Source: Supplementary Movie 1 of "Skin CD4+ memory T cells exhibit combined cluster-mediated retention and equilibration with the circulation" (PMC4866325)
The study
The authors ask where CD4+ memory T cells sit in mouse skin, how they move, and whether they stay there or exchange with the blood, before and after herpes simplex virus (HSV-1) infection or a contact sensitizer.

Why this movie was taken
To watch virus-specific CD4+ T cells in the skin of living, anaesthetised mice after infection. 10,000 naive GFP-expressing gDT-II cells (transgenic CD4+ T cells specific for HSV glycoprotein D) were transferred into B6 mice, which were infected with HSV-1 on the flank the next day. Two-photon imaging of flank skin, 40-100 µm below the surface; z-stacks every 60 s, for 45 min to 1 h per recording. Green: gDT-II cells, and also hairs, which are autofluorescent. Blue: second harmonic signal from collagen, marking the dermis. Single panel; title cards give the day after infection and the example number, the first being "Day 30 post-HSV, Example 1". How many examples follow is not known. Scale bar 50 µm in the first example.

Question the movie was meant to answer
Where are the T cells relative to the hairs, do they move, and if so, how?

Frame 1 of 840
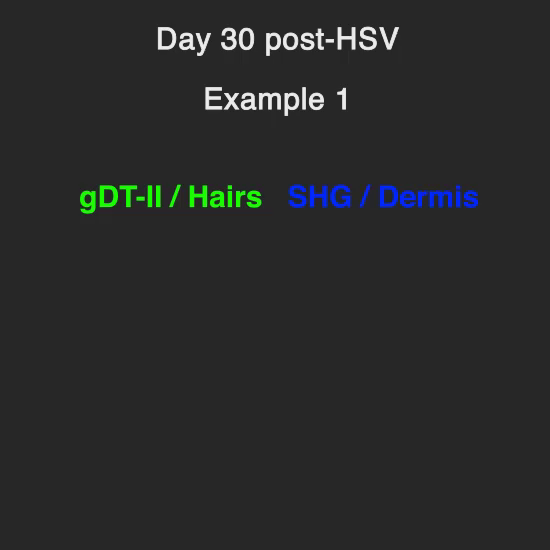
The system is mouse flank skin a month after HSV-1 infection, together with the virus-specific CD4+ T cells that the infection recruited. The gDT-II cells carry a receptor for HSV glycoprotein D presented on MHC class II. After transfer as naive cells they would normally be primed in the draining lymph node, divide, and enter the inflamed skin as effectors. In this model infectious virus is cleared from skin, and effector cytokine production stops, about a week after infection (PMC4133397), so cells present at day 30 are probably memory cells rather than effectors fighting virus. They would crawl by actin-driven amoeboid movement through dermal collagen, which the second harmonic signal marks, and around hair follicles, whose keratinocytes and neighbouring antigen-presenting cells can supply chemokines and survival signals. In other work, CD8+ memory T cells in mouse skin settle in the epidermis and move slowly there, whereas CD4+ memory cells were more motile and mainly dermal (PMC7996247); where these cells sit relative to follicles is what the recording probes. Because hair shafts autofluoresce in the same channel as GFP, cells must be told apart from hairs by shape and by independent movement.

This opening frame is only the title card for day 30, Example 1. It fixes the memory stage but shows no tissue, so T cell position and motility are still unknown.

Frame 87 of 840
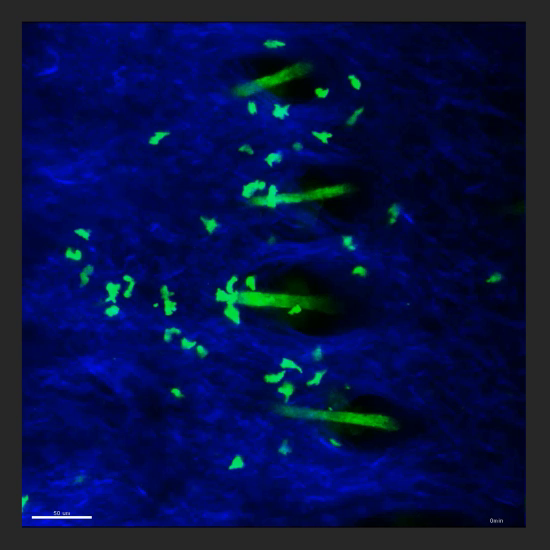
The gDT-II memory cells persist in the skin a month after infection, and at the start of this recording (0 min) they are unevenly distributed. Roughly forty lie in a field about 420 µm wide, many gathered around four hair follicles, which appear as collagen-free gaps crossed by autofluorescent shafts. They crowd one end of the middle two shafts, where collagen signal closes in, probably the deeper part of each obliquely set follicle. Keratinocytes or antigen-presenting cells there may retain them through chemokines or survival signals, though this frame cannot show that.

Most other cells lie over collagen, consistent with a dermal position, including a loose arc away from any visible shaft, perhaps around a vessel or a follicle out of view. At least one overlaps a follicle gap, but if this is a depth projection, overlap does not prove it is inside the epithelium.

Many cells are elongated, bent or lobed, roughly 10–20 µm long, which suggests amoeboid crawling. A single time point cannot yet show movement.

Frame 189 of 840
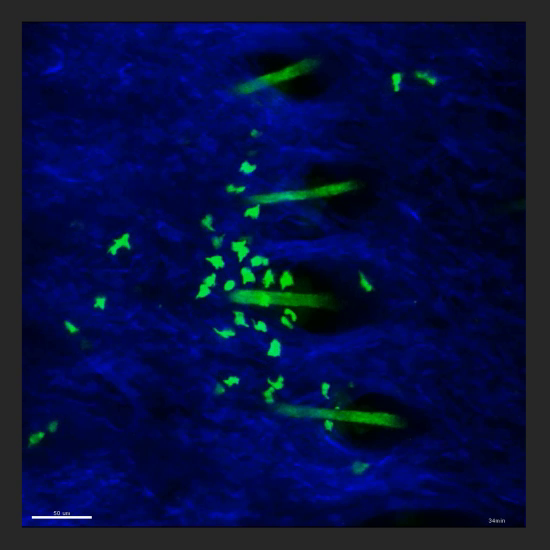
The gDT-II memory cells are actively patrolling the dermis. Within 34 min almost all have changed position, crawling at about 3–4 µm/min in the flattened view, while hairs and collagen shift by only about 5 µm together, so tissue drift cannot explain it. Cells stay lobed and change outline from one time to the next, supporting amoeboid crawling over tens of micrometres through the collagen.

Their distribution turns over too. Cells leave the surroundings of the uppermost follicle, and the loose arc mostly disperses, which weakens my suggestion that a fixed structure held it. The third follicle gains cells steadily: some gather between it and the lowest follicle by about 11 min, then spread along both its flanks, so the number within about 35 µm of its shaft rises from about five to about fourteen. Over the same period the dermis away from the shafts loses about half its cells, so the third follicle probably draws on passing cells. Locally produced chemokine or brief contacts with antigen-presenting cells could slow them there, but random wandering could also produce such a cluster.

About a quarter fewer cells are visible by 20 min. Hair and collagen signals dip earlier and recover, so a change in imaging depth or exits through the field edges could account for the loss without death. Entry into the follicle epithelium remains unproven.

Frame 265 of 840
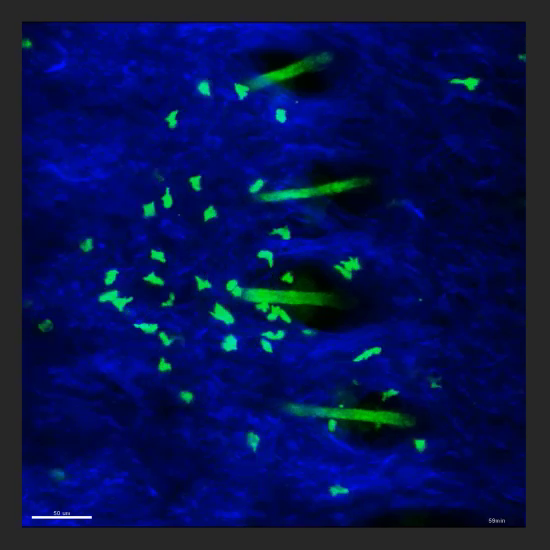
The gDT-II memory cells keep patrolling at about 4 µm/min, and the group at the third follicle thins and changes shape without dispersing. It is densest near 36 min, with about fourteen to fifteen cells within about 35 µm of the shaft, still holds about eleven to thirteen until 54 min, and has about nine near the end, still the most occupied of the four. Meanwhile cells stretch out from it into the collagen-rich dermis as an arc at 47 min and a row at 51 min, and by 59 min many are spread loosely on the side beyond the shaft's presumed deep end. The number of cells away from the shafts roughly doubles, so the dermis is refilled partly from elsewhere. A few others reach the uppermost follicle, which had emptied earlier. Motile cells thus seem to pass between follicle surroundings and dermis while the follicle keeps a population, although how long any one cell stays cannot be read in the crowd.

The recurring arc reopens the idea, which I had discounted, of shared routes such as collagen gaps or a vessel; chance alignment also remains possible. The visible cell number returns to its starting level, so the earlier dip probably reflected movement through the imaged volume, or the imaging depth, rather than death.

A small body beside the lowest shaft barely moves throughout; it could be a sessile cell or autofluorescent follicle material. Most motile cells remain over collagen, with no clear settling in the epithelium.

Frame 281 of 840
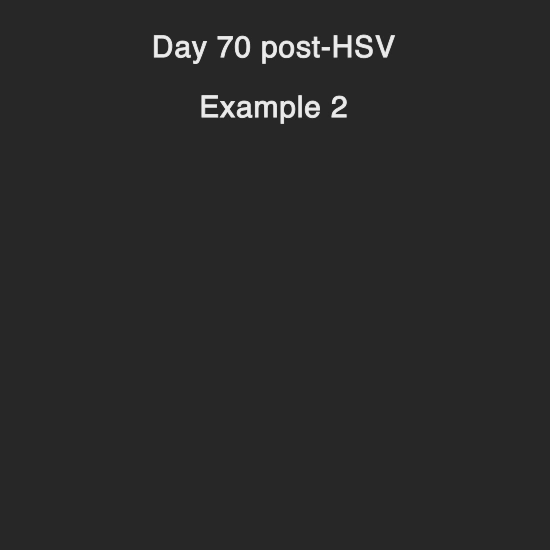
The system under study shifts to a later memory stage: the title card announces day 70 after HSV-1, Example 2, about forty days beyond the first recording. No tissue is visible yet, so this frame shows nothing about whether gDT-II cells persist, where they sit or how they move. It is presumably another mouse or skin site, so differences from day 30 need not reflect ageing of one population.

The comparison is still useful. By day 70 any residual effector response should have waned, so cells that still crawl through collagen and gather unevenly at follicles would suggest that patrolling is a stable memory property rather than a leftover of inflammation. Fewer or slower cells might instead point to attrition, return to the circulation or settling. Persistence in skin could reflect long-lived residents or replacement from blood, and an hour-long recording of GFP-expressing cells cannot by itself separate these.

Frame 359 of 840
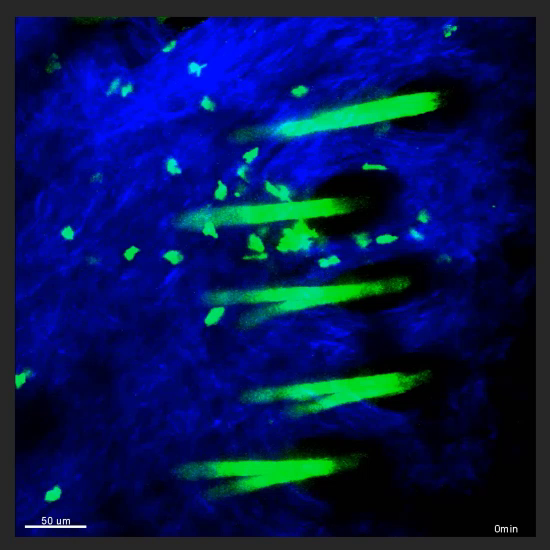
The gDT-II memory cells are still in flank skin 70 days after infection, so the population, or its replacement, outlasts the acute response by many weeks. At the start of this recording (0 min) roughly thirty are visible, somewhat fewer than at day 30, but one field per stage cannot show attrition.

They are again patchy. Most gather around the second of five follicles, while the two lowest have almost none nearby, so a follicle alone is not enough to hold cells. Beside the second shaft a clump about 30 µm across is too large for one T cell; it is probably several touching, perhaps around an antigen-presenting cell, though overlap in depth or autofluorescent follicle material could look similar.

Other cells lie scattered over collagen, consistent with a dermal position. Lobed, branched and thin elongated outlines resemble those of the crawling day 30 cells, but one time point cannot show that they are moving.

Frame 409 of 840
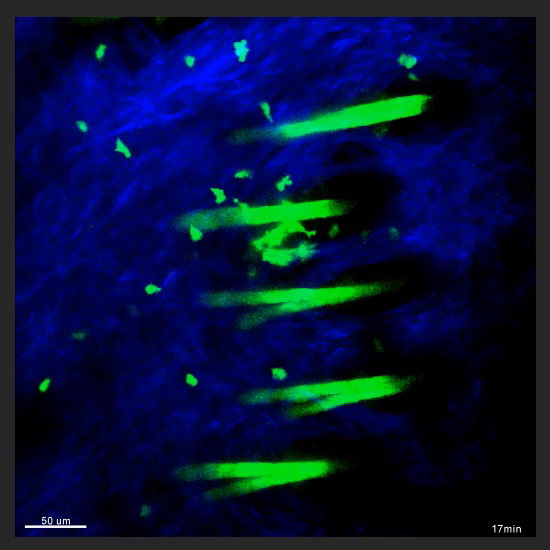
The gDT-II cells at day 70 are still patrolling, at about 3 µm/min, and many are converging beside the second follicle. Nearly all isolated cells change place within 17 min while shafts and collagen hold still. Beside the third shaft one unusually large body pinches at its middle by 4 min, stretches, and separates by 8 min into two cells of about half its size, which crawl apart. This could be a division, or two touching cells parting; without a nuclear label the two cannot be told apart. One of the pair reaches the fourth shaft, about 70 µm from the start, at roughly 4 µm/min, so the near-empty surroundings of that lower follicle do not mark a barrier.

The clump does not simply sit there: it opens into branched arcs by 9–11 min, forms a ring about 50 µm across around an unlabelled centre at 14 min, then partly closes. Meanwhile separate cells along that flank move in and merge with it as it enlarges. This remodelling argues against autofluorescent follicle material and supports several touching T cells. Across the whole field about a third fewer cells are detected by 17 min, and collagen signal falls by a similar fraction, so some cells have probably left the imaged depth rather than joined.

The clump's cells may be crawling around an antigen-presenting cell cluster or a follicle appendage such as a sebaceous gland, held by local chemokine or contact; no label identifies the centre.

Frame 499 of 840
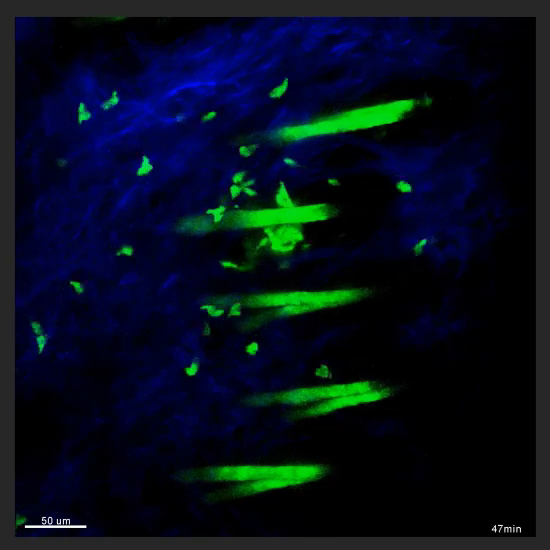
The gDT-II cells at day 70 now show two behaviours side by side: continued patrolling in the dermis and prolonged holding at one follicle. From 17 to 47 min scattered cells keep changing place and outline. One cell reaches the tip of the lowest shaft at about 27 min, leaves it by 31 min and crawls on toward the fourth shaft, so the lowest follicle is visited but does not hold it.

The clump beside the second shaft keeps its site throughout. It contracts, extends a fainter lobe at 37 min, reopens around a small unlabelled centre at 42 min and closes again, so its cells are probably motile but confined. Directly across the shaft, one cell, or a succession of cells, holds the same spot from 27 min. From about 41 min more cells gather on that opposite flank, and by 47 min several lobed cells lie there and toward the shaft's fainter end; the labelled area on that side roughly triples from 37 min. The site is therefore recruiting as well as holding cells. Occupancy on both flanks fits a niche at one follicle level, perhaps sebaceous gland or antigen-presenting cells.

Collagen signal continues to dim while shafts stay put, probably an imaging effect rather than matrix loss, so fewer visible cells need not mean fewer cells.

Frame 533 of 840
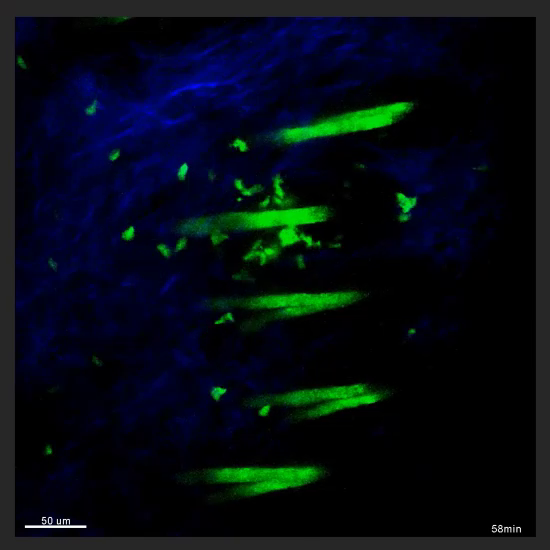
The follicle-associated gDT-II group is now loosening while the dermal cells keep patrolling. Compact until about 50 min, the clump opens by 53 min into separate lobed bodies, and by 58 min these spread over roughly 80 µm around a core still pressed to the second shaft. This strengthens the reading of many touching motile T cells. The cells that had gathered across the shaft also draw out into several branched outlines, so both flanks of this follicle are still occupied. Shaft and collagen signals keep fading, which could make the gaps look wider than they are.

Traffic also runs inward: two cells leave the third shaft's tip and head toward the clump by 50 min, and others approach the second follicle from nearby dermis. Another crawls about 45 µm from between the third and fourth shafts to the latter's tip, near 4 µm/min. Cells therefore probably exchange through a shared site, slowed by chemokine or brief antigen-presenting cell contacts rather than firmly anchored. Confinement looks looser than I described, but whether released cells return to the dermis is not yet shown.

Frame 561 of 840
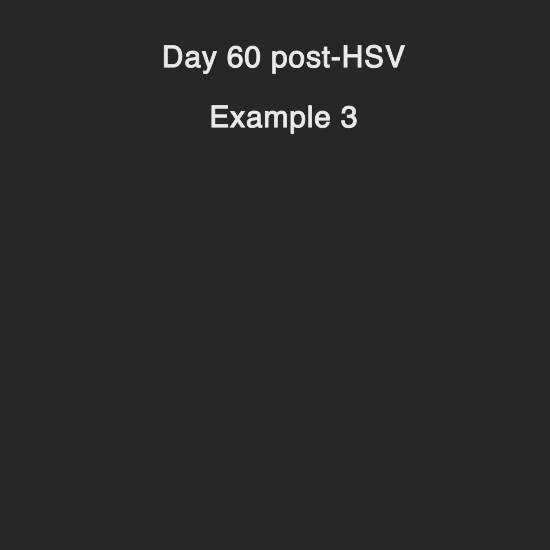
The system under study changes again, to flank skin at day 60 after HSV-1, Example 3. This stage falls between the two already seen, so the examples are not a chronological series, and differences between them may reflect mouse or skin site as much as time. No tissue is visible yet, so nothing can be said about where these gDT-II cells sit or how they move. The day 70 recording also ends without showing whether cells released from the second follicle's clump return to the dermis.

Day 60 is another memory stage, well after infectious virus is normally cleared in this model, so it tests which behaviours recur. Crawling through collagen at a few µm/min with uneven gathering at some follicles would support perifollicular patrolling as a general habit of these memory cells. A lasting, remodelling clump would suggest that certain follicles offer local retention cues, whereas its absence would leave the day 70 cluster as possibly a local peculiarity.

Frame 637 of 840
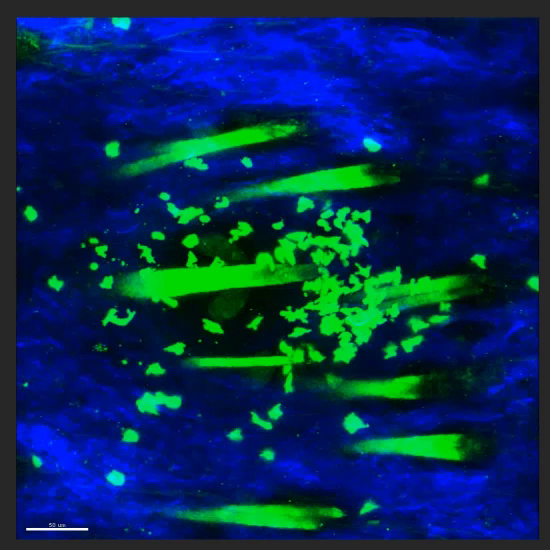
The gDT-II memory cells at day 60 are strikingly concentrated at one group of follicles. Close to a hundred appear in a field of similar size to the earlier ones, against thirty to forty before, a difference that may reflect mouse or local infection history rather than time. Most crowd a zone about 130 µm across between the tapering end of the thickest central shaft and its neighbour, in collagen-poor tissue. The lower follicles have few cells, so uneven follicle occupancy recurs.

Two faint rounded bodies flank the central shaft, probably its paired sebaceous glands seen by autofluorescence. The cells crowd mainly beyond them, which weakens my suggestion that the gland itself is the focus, at least here. Chemokine or antigen-presenting cells around the follicle, or a former infection site, could hold them.

Lobed and branched outlines suggest crawling, while several outlying cells over collagen look rounder. Motility and lasting retention cannot be judged from this first view of the tissue.

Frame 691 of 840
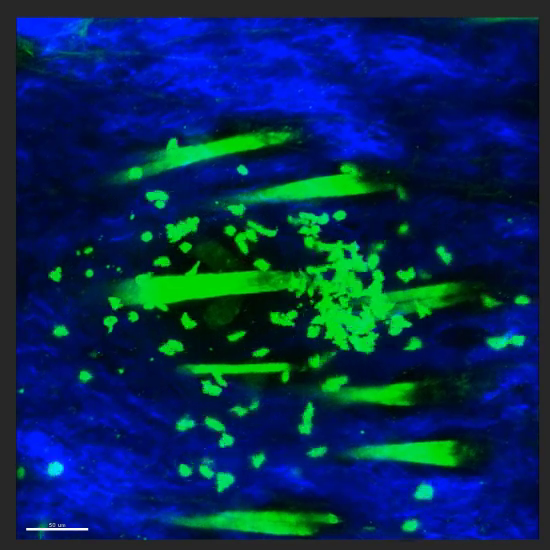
The gDT-II cells at day 60 keep crawling in the dermis, at about 3 µm/min, while the dense group holds its place by the follicles. Hairs and collagen slide together by only about 6 µm over what is probably about 18 min, so the larger changes are the cells' own. The group rearranges continually: its arm beside the central shaft loosens into separate branched cells, then cells draw together. It ends as a packed mass roughly 70 by 90 µm between the two shaft ends, while the far flanks of the neighbouring shaft thin out. The cells are therefore motile but collectively confined, as at day 70. Shared chemokine or repeated contacts with antigen-presenting cells could cause this, though individual residence times cannot be read in such a crowd.

Not every body moves. About eight small, smooth, round bodies, some 8–10 µm across, stay fixed relative to the tissue, mostly along one flank of the central follicle and beside the neighbouring shafts, while lobed cells crawl past them. They may be arrested or dying gDT-II cells or autofluorescent material; nothing here identifies them.

Few cells overlap the presumed sebaceous glands, which supports a focus beyond them. One rounded outlying cell in collagen turns back on itself, covering well over 100 µm for a net move of about 45 µm, so a rounder outline does not by itself mean arrest.

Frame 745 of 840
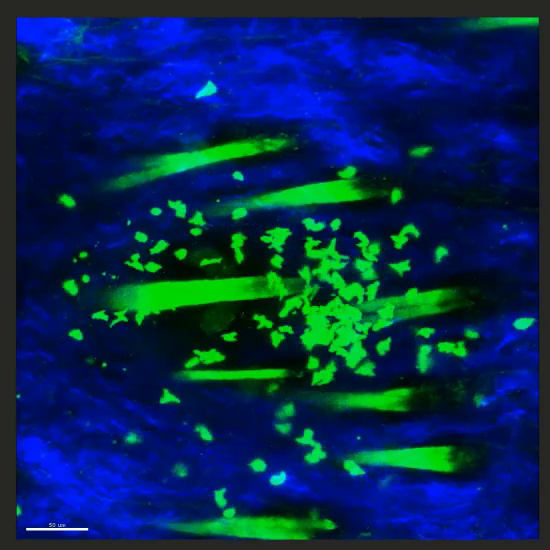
The gDT-II group stays at the same follicle level but loosens, so these cells appear confined as a population without being locked together. Over probably another 18 min, the packed mass narrows to a column, opens into curved arms, and regathers on the side nearer the thin shaft. By the end it has spread into separately visible branched cells, densest on that side. Other cells appear over the central shaft's tapering tip, probably crawling around the follicle wall, although depth overlap cannot show entry into the epithelium. Few cross the presumed sebaceous glands. A shared chemokine field or repeated brief contacts with antigen-presenting cells could explain such crowding better than firm adhesion.

Dermal patrolling continues: one cell apparently leaves the uppermost shaft's flank and enters the dense collagen, covering about 50 µm at roughly 3 µm/min. The emptying I noted there was therefore temporary, and dense collagen is no barrier. Another outlying cell crawls out of the field, showing directly that migration can change local counts without death.

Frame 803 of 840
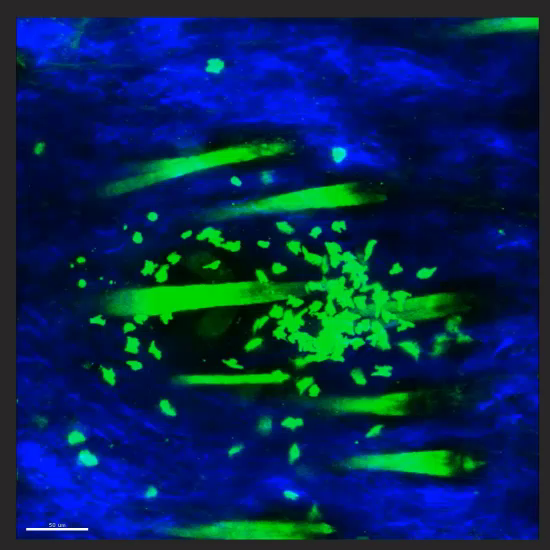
The gDT-II group still holds its follicle level while its cells keep reshuffling, which supports collective confinement of motile cells. Over probably 19 min, the cells draw out into slanting streams between the central shaft's tip and the neighbouring shaft, pack together, then open small unlabelled gaps. They finish denser again, pressed around both shaft ends. The gaps recall the day 70 ring and could mark antigen-presenting cells, other unlabelled cells or chance openings. A local chemokine field with brief contacts remains a plausible explanation.

Away from the group, cells come to line the lower flank of the central shaft's far end. One presumed sebaceous gland stays free of cells and the other is overlapped mainly by a single thin, elongated cell, so the gDT-II cells seem to skirt them, perhaps by crawling along the outside of the follicle wall. The small round bodies beside the follicles still have not moved, so crawling and immobile labelled bodies lie side by side.

In dense collagen, the cell that entered earlier wanders back and forth, ending only about 25 µm from its start relative to the tissue. A second, rounded cell nearly pauses in collagen beside the upper shafts for the last several minutes. Dermal patrolling therefore includes turning and stopping, and short fast runs overstate net travel.

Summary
The gDT-II cells are HSV-specific CD4+ memory T cells that, weeks after infectious virus is normally cleared from this skin, still crawl through flank dermis, change shape, turn and sometimes pause. At day 30, some forty to fifty cells patrolled over 59 min. A group built up at the third follicle, from about five cells to about fourteen by 36 min, then thinned to about nine as others spread through collagen-rich dermis; it never fully dispersed. At day 70, about thirty separate cells patrolled while a clump beside the second follicle kept its site, opened into a ring at 14 min, was joined by cells on the opposite flank from about 41 min, and loosened by 58 min. At day 60 (shown last, no readable clock, probably about 55 min), about a hundred cells surrounded one follicle group, rearranging continually while the crowd held its level; about eight small round bodies there never moved. Individual cells therefore move while some follicles keep a population nearby. Chemokine or brief contacts with antigen-presenting cells could explain this, but neither was labelled, and persistence over weeks could reflect residence or replacement from blood.

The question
The movie answers this partly. Location is clear at the tissue level: most cells lie over collagen or around follicles, often crowded near one end of a shaft, while some follicles have few cells (frames 265, 499, 637, 803). Entry into the follicle epithelium is unproven, because overlap may come from depth. Movement is clear: most isolated cells change place while hairs and collagen shift little or together, by about 17 µm at most over the day 60 recording (frames 87–265, 359–533, 637–803). The mode looks amoeboid, with changing lobed outlines; simple tracks in the flattened view give medians of about 3–4 µm/min, with turning and pausing. In the companion recording at day 31, tracks coil around one follicle and run longer and straighter between follicles, which fits local confinement. Individual residence times, true speeds and directional bias need 3D tracking. Visible cell numbers, especially at day 70, also follow signal loss and so do not measure death or departure.

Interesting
First, follicles differ greatly in occupancy: at day 60 one group is crowded while lower neighbours have few cells (frames 637, 803). This could mark former infection sites or local antigen-presenting cells. The unevenness is certain, its cause unknown. MHC class II and chemokine reporters, with a virus that marks infected cells, could test it.

Second, cells skirt two faint bodies flanking the central shaft at day 60, probably sebaceous glands, and crowd beyond them. One stays free of cells throughout, the other nearly so. This could reflect exclusion by a basement membrane or cues at another follicle level. I am moderately sure of the avoidance, less of the identity. Lipid and laminin staining with depth-resolved imaging would test both.

Third, two events bear on how the population is kept. At day 70 a large body beside the third shaft separates by 8 min into two half-sized cells that crawl apart (frames 359–409), possibly a division but equally two touching cells parting. At day 60 small round bodies stay fixed among crawling cells (frames 637–803); they could be arrested or dying T cells or autofluorescent material. The observations are firm, the identities open. A nuclear or cell-cycle reporter, a death dye and a second T cell label would separate these. Unlabelled centres, as in the day 70 ring, could hold antigen-presenting cells; CD11c-reporter mice and photoconversion of clustered cells would test contact and residence.

